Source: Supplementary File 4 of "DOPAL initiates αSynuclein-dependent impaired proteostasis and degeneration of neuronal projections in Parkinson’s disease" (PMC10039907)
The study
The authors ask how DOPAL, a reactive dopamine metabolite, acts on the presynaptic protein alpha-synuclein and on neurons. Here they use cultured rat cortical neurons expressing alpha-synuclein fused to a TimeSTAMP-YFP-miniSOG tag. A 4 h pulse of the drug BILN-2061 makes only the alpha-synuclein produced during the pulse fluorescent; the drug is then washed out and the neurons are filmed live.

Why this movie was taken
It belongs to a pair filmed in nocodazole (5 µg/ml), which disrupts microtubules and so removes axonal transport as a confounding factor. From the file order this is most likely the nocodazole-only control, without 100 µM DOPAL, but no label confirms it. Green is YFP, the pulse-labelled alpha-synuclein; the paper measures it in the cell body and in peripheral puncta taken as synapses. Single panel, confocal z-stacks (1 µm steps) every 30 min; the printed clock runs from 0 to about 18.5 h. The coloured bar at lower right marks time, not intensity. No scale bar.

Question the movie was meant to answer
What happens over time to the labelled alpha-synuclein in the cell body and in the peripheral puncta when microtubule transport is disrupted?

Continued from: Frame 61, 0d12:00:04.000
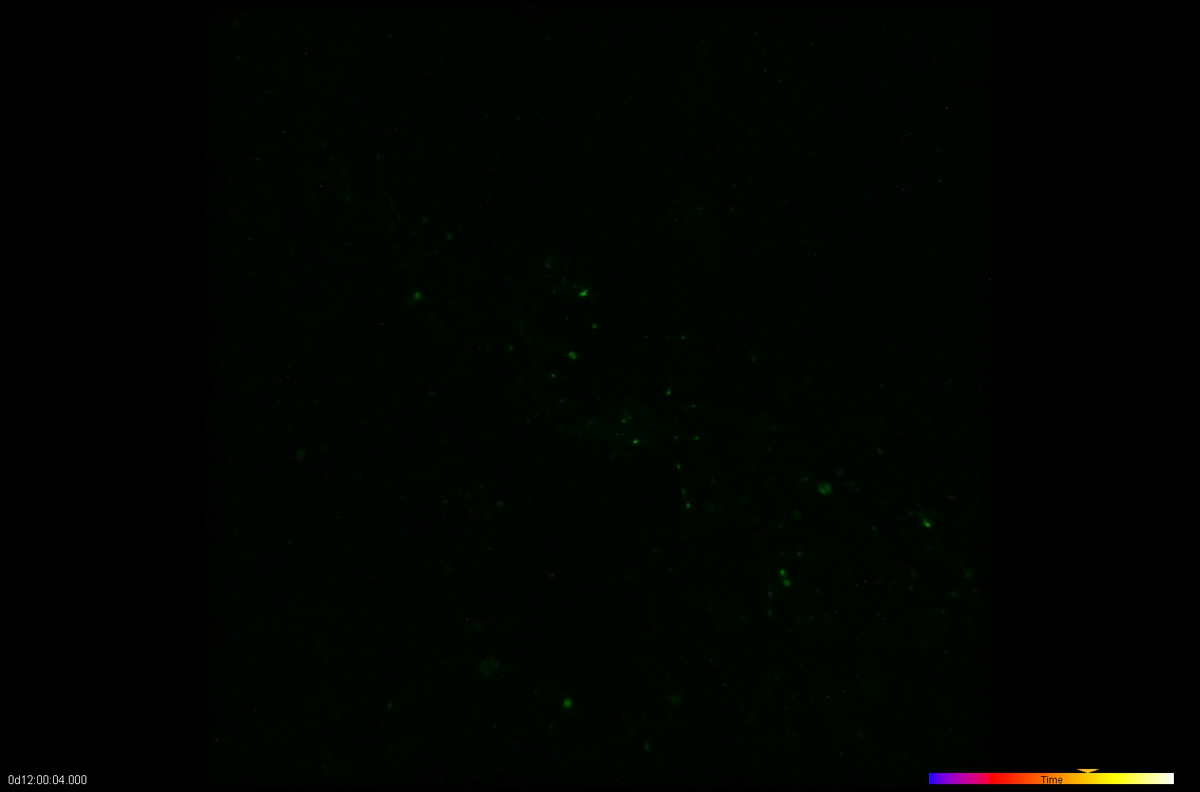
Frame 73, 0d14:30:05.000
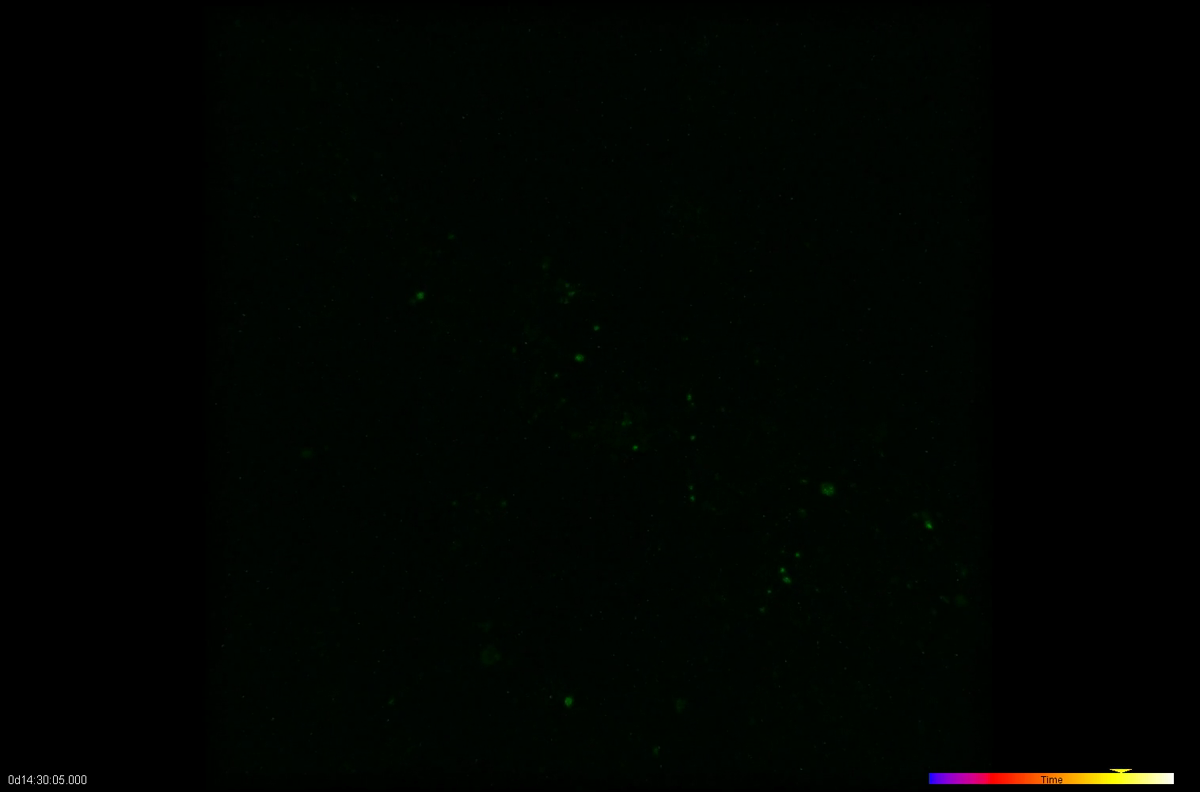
The neuron's remaining alpha-synuclein cohort stays concentrated in a few puncta, and these sites are still mechanically active after 14 h in nocodazole. On the passing axon, a middle punctum fades by about 13 h. From 13 to 14.5 h the upper punctum shifts sideways until it lines up with one that was beside the row and with the lowest two, which move closer together. A flexible axon being straightened, perhaps by actomyosin tension or movement of a neighbouring process, would explain this better than cargo transport.

The cluster above the cell body, which had drawn into one bright elongated body, breaks into several dimmer spots around 13–13.5 h. Since it has opened and closed before, this may again be rearrangement, but this time it has also become much dimmer, so it is probably losing or dispersing protein, although focus or reorientation could contribute.

The lower spot over the cell body persists but dims, while its upper neighbours blur into faint haze. The two-lobed body above the cell body keeps its signal and begins to move toward the cell body.

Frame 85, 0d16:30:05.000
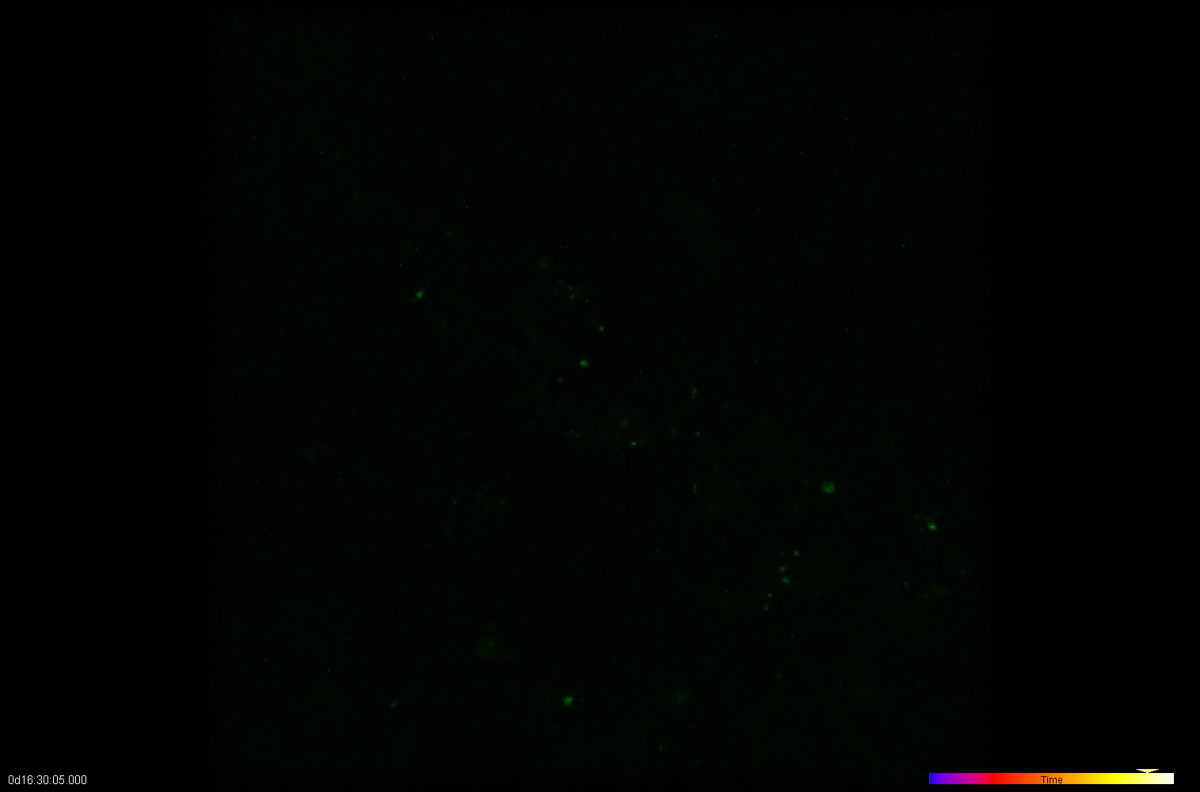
The passing axon is now losing alpha-synuclein from all its puncta together. Its lowest two puncta draw into a short streak by about 15.5 h, and by 16 h the streak is faint; the upper puncta dim too, the topmost becoming elongated and weak, so that each site loses roughly a third to a half of its signal in 2 h. Varicosities on one axon may share a rate of vesicle loss or protein turnover, although that axon could also be leaving the focal range. Over the same period the large rounded body, the distal bright pair and the compact body above the cell body hold their signal. Uniform bleaching would not readily produce this contrast, but these bodies have barely dimmed since early in the film, and the rounded one not at all, so they may be stable deposits or autofluorescent debris rather than better-retaining boutons.

Mechanical remodelling also continues. The compact body above the cell body and its neighbours shift together toward the cell body, while the persistent spot over it and the axon row move slightly the opposite way. Distal puncta barely move, so this is local displacement, probably tension on neurites rather than drift or cargo transport.

The cell body keeps only a trace of haze.

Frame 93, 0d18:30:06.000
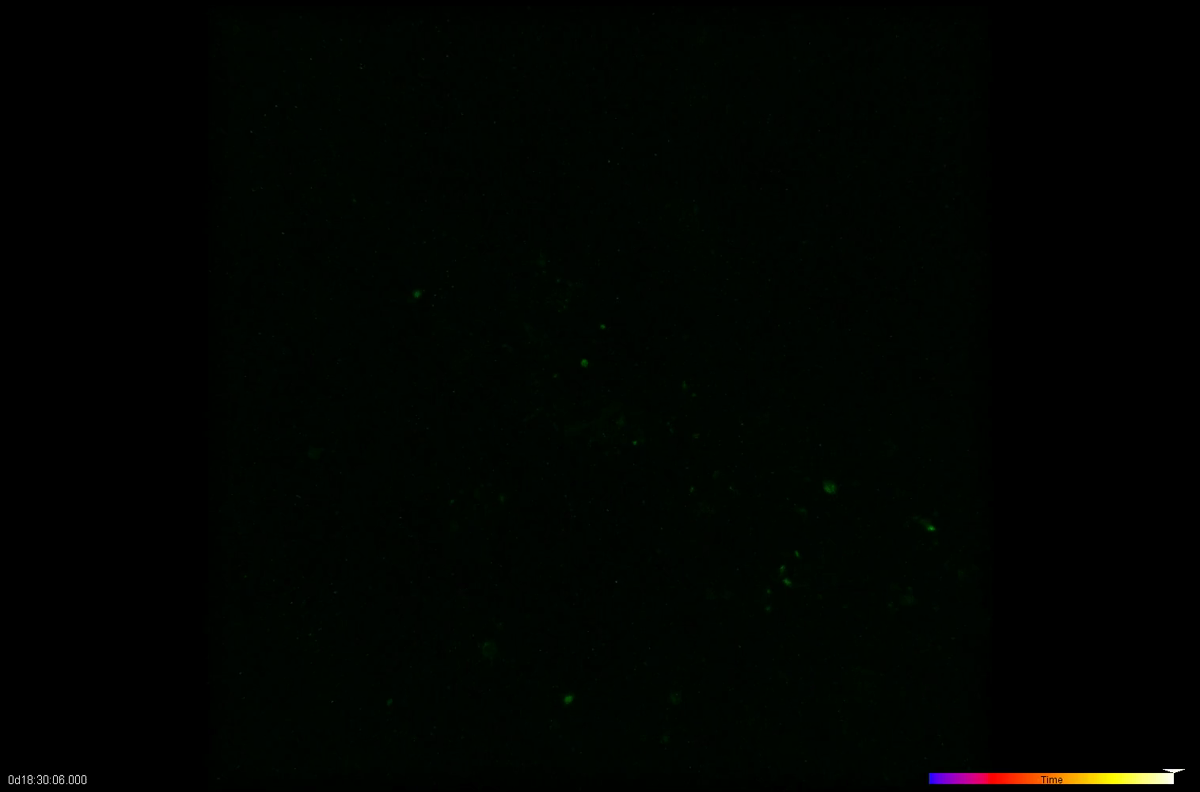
By the end of the film the neuron has almost no diffuse alpha-synuclein left from the labelled cohort: the cell body is at about 3% of its starting signal, close to background. Among the puncta the decline has become slow and uneven, with few left to lose. The spot over the cell body weakens, and the faint cluster at the apical-like side is barely visible by 18 h. The compact body above the cell body, the large rounded body and the distal bright pair keep clear signal. Because these bodies have dimmed little or not at all, they need not be boutons; stable deposits or autofluorescent debris would look the same.

On the passing axon, the elongated top punctum has separated into two spots by 17 h, still visible but dim at 18.5 h, and the middle one fades further. The lowest streak persists as a small spot with little further loss, so that axon has not emptied completely.

Overall, nocodazole has not trapped the cohort in the cell body: soluble protein disappears early, most puncta follow within hours, and a few retain theirs longest. Degradation, diffusion, residual transport and bleaching cannot be fully separated here.

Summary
Alpha-synuclein is made mainly in the cell body and is known to exist as a soluble pool and a pool bound to synaptic vesicles. YFP marks a single cohort, so after complete washout the neuron can only move, dilute or degrade it. At 0 h the cohort fills the cell body and dendrites smoothly and also sits in puncta that are probably boutons. The diffuse pool falls from the first hour, halving about every 2.5 h, and a fainter second cell body fades at the same rate. The cell body is near 40% of its start at 3 h, an eighth at 7 h, 5% at 12 h and 3% at 18.5 h. Most puncta follow with a delay: about 60% of the clear ones remain at 3 h, a quarter at 7 h and about a tenth at 12 h. A few hold or gain signal for 4–5 h, and puncta shift, merge and separate throughout. Rapid loss of soluble protein, with a less mobile fraction at selected sites, would explain this, but bleaching, focus and declining cell health could contribute.

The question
The movie answers the question partly. With microtubules disrupted, the cell body loses nearly all its labelled alpha-synuclein, while puncta lose theirs later and unevenly. Transport loss therefore does not trap the cohort in the cell body. One punctum beside the lower dendrite rises several-fold between 0 and 4.5 h, so local gain occurs, but changes of position and focus prevent me from calling it net delivery. In the paper's Supplementary File 2, filmed over 24 h and probably without nocodazole, cell bodies fade with a similar half-time of 2–3 h, but two of them brighten again after about 10 h; this cell body does not. In File 5, probably nocodazole plus DOPAL, the main cell body keeps over two thirds of its signal throughout, so if imaging was the same, bleaching alone is unlikely to explain the loss here. These treatments are inferred, not labelled, and each film is one field, so they do not establish DOPAL's effect. Alpha-synuclein is described as long-lived (PMC12346604), so degradation alone would be unexpectedly fast unless the tag destabilises it. Degradation, diffusion and residual transport remain unseparated, and no synaptic marker identifies the puncta.

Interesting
1. Retention differs between sites. The axon passing the cell body loses most of its signal by 16–18.5 h, whereas a rounded body does not dim at all and a compact body and a distal pair lose only about 15%. A common explanation is that brighter boutons hold more immobile synuclein, as in mouse cortex (PMC2868057), but the non-fading bodies may be stable deposits or autofluorescent debris. I am sure of the difference and unsure of its cause. Photobleaching recovery in synaptophysin-marked boutons, with unlabelled controls, would test it.

2. Puncta move in groups despite nocodazole. The row beside the cell body shifts sideways and straightens by 14.5 h, while distal puncta barely move. Tension on a flexible axon is likely, but its source is a guess. A membrane marker with blebbistatin or latrunculin would test it, with tubulin staining to confirm depolymerisation.

3. Short spikes emerge on the cell body's margin from about 1 h and are clear by 2 h. Microtubule loss may release GEF-H1 to activate RhoA, as in other cells (PMC7399486), or they may be fibres left by a retracting margin, or early injury. My confidence in the cause is low. A RhoA sensor, a ROCK inhibitor and a viability dye would separate these.

